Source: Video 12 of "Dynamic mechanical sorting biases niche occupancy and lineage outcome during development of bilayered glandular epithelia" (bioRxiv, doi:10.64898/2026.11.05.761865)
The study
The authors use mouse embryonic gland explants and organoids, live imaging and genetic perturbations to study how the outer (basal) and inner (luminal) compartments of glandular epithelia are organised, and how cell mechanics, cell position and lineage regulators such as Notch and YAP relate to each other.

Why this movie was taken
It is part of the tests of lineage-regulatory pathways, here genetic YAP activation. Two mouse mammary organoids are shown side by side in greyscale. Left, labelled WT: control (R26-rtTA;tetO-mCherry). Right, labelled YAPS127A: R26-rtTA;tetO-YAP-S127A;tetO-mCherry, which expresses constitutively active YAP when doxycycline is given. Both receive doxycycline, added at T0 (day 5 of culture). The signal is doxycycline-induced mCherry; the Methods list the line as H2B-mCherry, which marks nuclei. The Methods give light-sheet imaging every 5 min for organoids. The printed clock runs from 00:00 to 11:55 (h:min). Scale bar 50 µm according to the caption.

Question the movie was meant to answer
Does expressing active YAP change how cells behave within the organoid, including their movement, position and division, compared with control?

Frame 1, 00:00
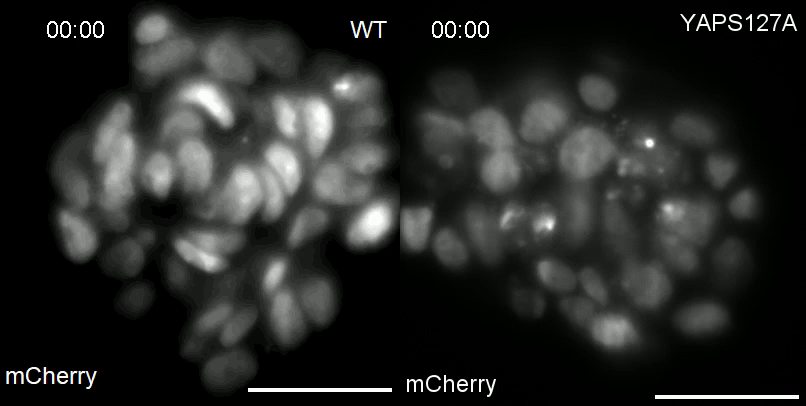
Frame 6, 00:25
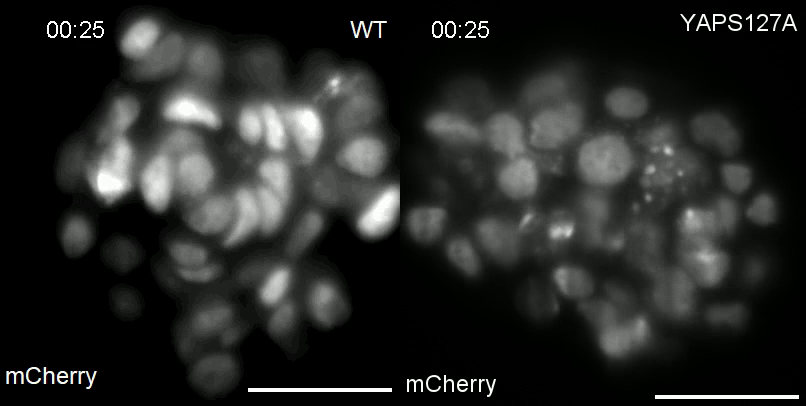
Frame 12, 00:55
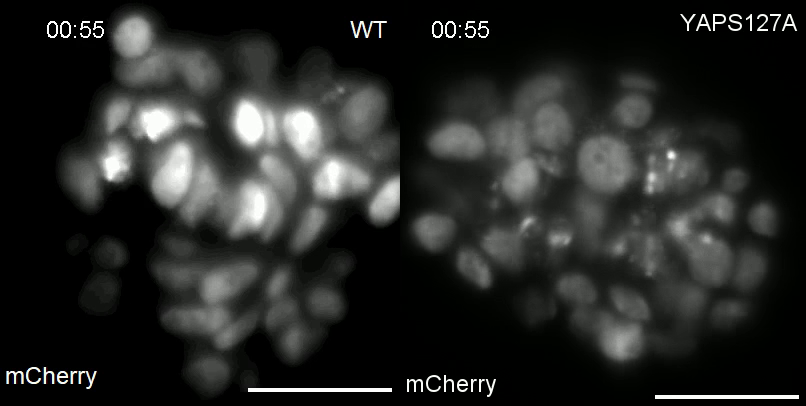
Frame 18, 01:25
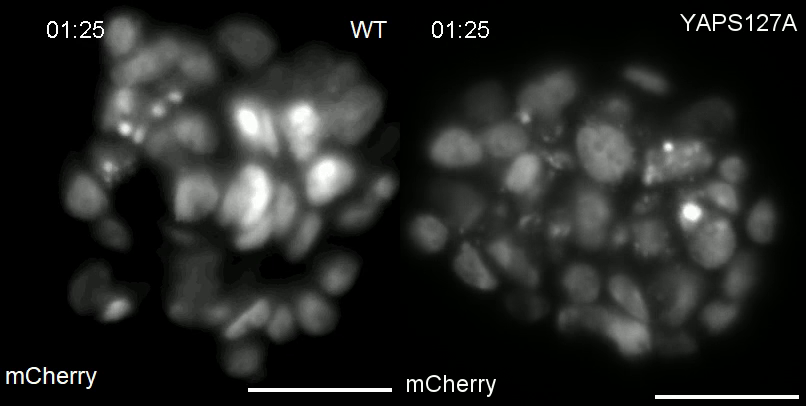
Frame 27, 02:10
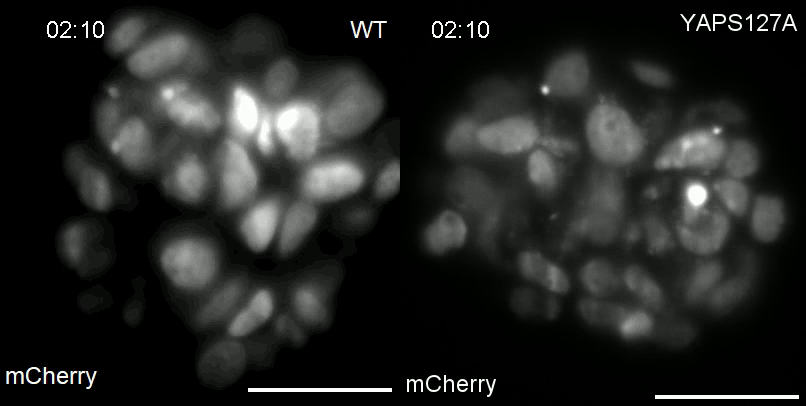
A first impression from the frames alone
The genotype difference may be in coherent turning or rolling rather than individual cell motility. Whole groups of control nuclei appear, fade and are replaced together (for example around 02:40-04:05 and 10:25-11:20), and the cluster's outline shifts sideways over hours. YAP-S127A nuclei mostly keep their arrangement, with a smaller coordinated depth shift around 09:10-09:40. Rotation is known in mammary acini. If the control is rolling about an axis in the image plane, correcting in-plane drift and rotation would not remove it, and it would look like fast repacking. Active YAP might then suppress collective rotation, which is a different biological effect from slowing neighbour exchange.

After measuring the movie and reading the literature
Control nuclei reshuffle locally; no rolling detected
In one control and one active-YAP organoid, the control changes faster and its neighbouring nuclei move more relative to each other; no steady fast roll of the whole cluster was detected, but slow or brief rolling cannot be excluded from a single optical plane.

The deciding test, 3D tracking with rigid rotation subtracted, cannot be run: the movie is one plane of one organoid per genotype. What follows is what that plane allows.

The first reader suggested that the control turns over faster because it rolls as a body, so that YAP might suppress collective rotation rather than slow individual cells. The turnover difference is real: after one hour 36% of control detections are still on the same track, against 54% in YAP-S127A. The group-wise pattern is not. Control nuclei enter and leave no more synchronously than chance (Fano 0.96/0.88; simulated focus jitter 5.7/4.4), do not cluster in space-time, and 0 of 2 named control windows has raised turnover. By eye those windows hold local events: a gap fills at lower left, and one nucleus brightens and fragments while the other half is unchanged; whether that is death is untested.

There is no net rotation about the viewing axis (3 and 0 degrees in 12 hours). Rolling about an in-plane axis should empty two opposite sides fastest. This shows in 1 of 6 control and 0 of 6 YAP windows. The control mean is 1.21 times null, not above YAP (1.29), against 2.6-2.9 for simulated 27 deg/h rolling. Rolling at 15 deg/h was near the limit.

Splitting in-plane motion, the coherent part is similar (7.2 vs 7.6 px per 30 min) while the residual is larger in control (9.7 vs 7.3, intervals apart). Neighbours change separation faster in control (5.9 vs 4.3 px; 360 and 616 pairs). This concerns nuclei that stay in view; it is not a count of neighbour exchanges.

Several results go the other way. For its turnover, the control moves less in plane (10.5 px) than repacking simulations (16.4-16.6) and is nearer to a 40 deg/h roll (11.5). Extra depth motion or lost tracks could explain this; YAP and TRULI show the same excess. The control window 08:00-10:00, two S10 DMSO windows and two S6 windows carry a two-sided signal. In S10 and S11, DMSO organoids have more coherent motion than DAPT or TRULI ones, though residual motion falls too. Slow or episodic rolling therefore stays open.

The paper already states that YAP activation largely immobilizes cells and plots reduced compartment exchange; I found no rotation analysis in it. Persistent rotation is known in human mammary alveoli. Greater local movement in the control is the better account at about 70%, and the finding adds little beyond the source paper.

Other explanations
1) Sustained fast rolling (27 deg/h or more about a fixed axis) as the main cause of control turnover: about 7%. For: the in-plane motion shortfall above. Against: weak two-sided signal, no larger than YAP (18, 19); no synchronous entry/exit (18, 20); different local histories on opposite sides (2, 23).
2) Slow or intermittent rolling in controls, reduced by YAP, adding to repacking: about 15%. For: WT 08:00-10:00 (p<0.005, 1 of 6 windows); S10 DMSO 2 of 6 and S6 2 of 4 windows at p<0.05 (18); coherent motion higher in DMSO than in treated organoids, 11.7 vs 6.6 (DAPT) and 11.5 vs 3.8 (TRULI), with coherent share 0.56 vs 0.39 and 0.53 vs 0.39, intervals touching or overlapping (21). Against: TRULI residual also falls, 10.8 to 4.7 (21); S11 DMSO 0 of 6 windows; the WT window looks like local change by eye (22); equal coherent motion in WT and YAP (21).
3) Focus or stage depth shifts as the main cause: under 5%. No step over 7 px in WT or YAP and Fano near 1 (17, 18). Against this dismissal: a few low-correlation steps in WT (frames 8, 28, 48, 124) and higher WT turnover in frames 3-33 (5.0 per frame).
4) Track loss from the irregular, crowded control, and detection differences in the dimmer, debris-rich YAP panel: about 30% as a contributor to the turnover gap (can hold together with the main explanation). Against as sole cause: treated panels rank below their own DMSO in 2 of 2 movies (17).

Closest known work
Nearest opened: PMC10903482 (passages). Human mammary organoid alveoli rotate persistently, cell speeds up to 1 um/min. Same: collective rotation in mammary organoids. Differs: human, branched, alveolar, no YAP manipulation; no comparable in-plane rotation was found here.
PMC7373425 (opened by search terms): light-sheet tracking in mouse mammary acini; the only matched passage concerned gel drift.
PMC4686989 (abstract opening only): model of coherent angular rotation under confinement.
PMC3277511 and PMC3538193 (cited in a check for coherent angular motion and acinar rotation; could not be opened).
PMC9705439 (opening only): LATS1/2 loss drives luminal-basal plasticity through YAP/TAZ; lineage, not motion.
My searches returned no paper on YAP suppressing mammary organoid rotation, within open titles and abstracts. Left as new: only the in-plane split of coherent and residual motion for one pair of organoids, a negative result for rolling.

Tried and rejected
First tracking threshold missed most dim YAP nuclei (8.9 per frame) and was discarded; a log-contrast detector gave 55 and 47 per frame. A simulation with 13 deg/h rolling plus slow repacking was not reliably detected, which set the limit of the test. Nuclear drift against outline drift was inconclusive because outlines are cropped; the nuclei do drift about 38 px further up than the WT outline, but S10 DMSO shows a similar gap. Longer neighbour-separation lags were dropped for WT (3 pairs at 120 min) and DMSO (6 pairs at 60 min).

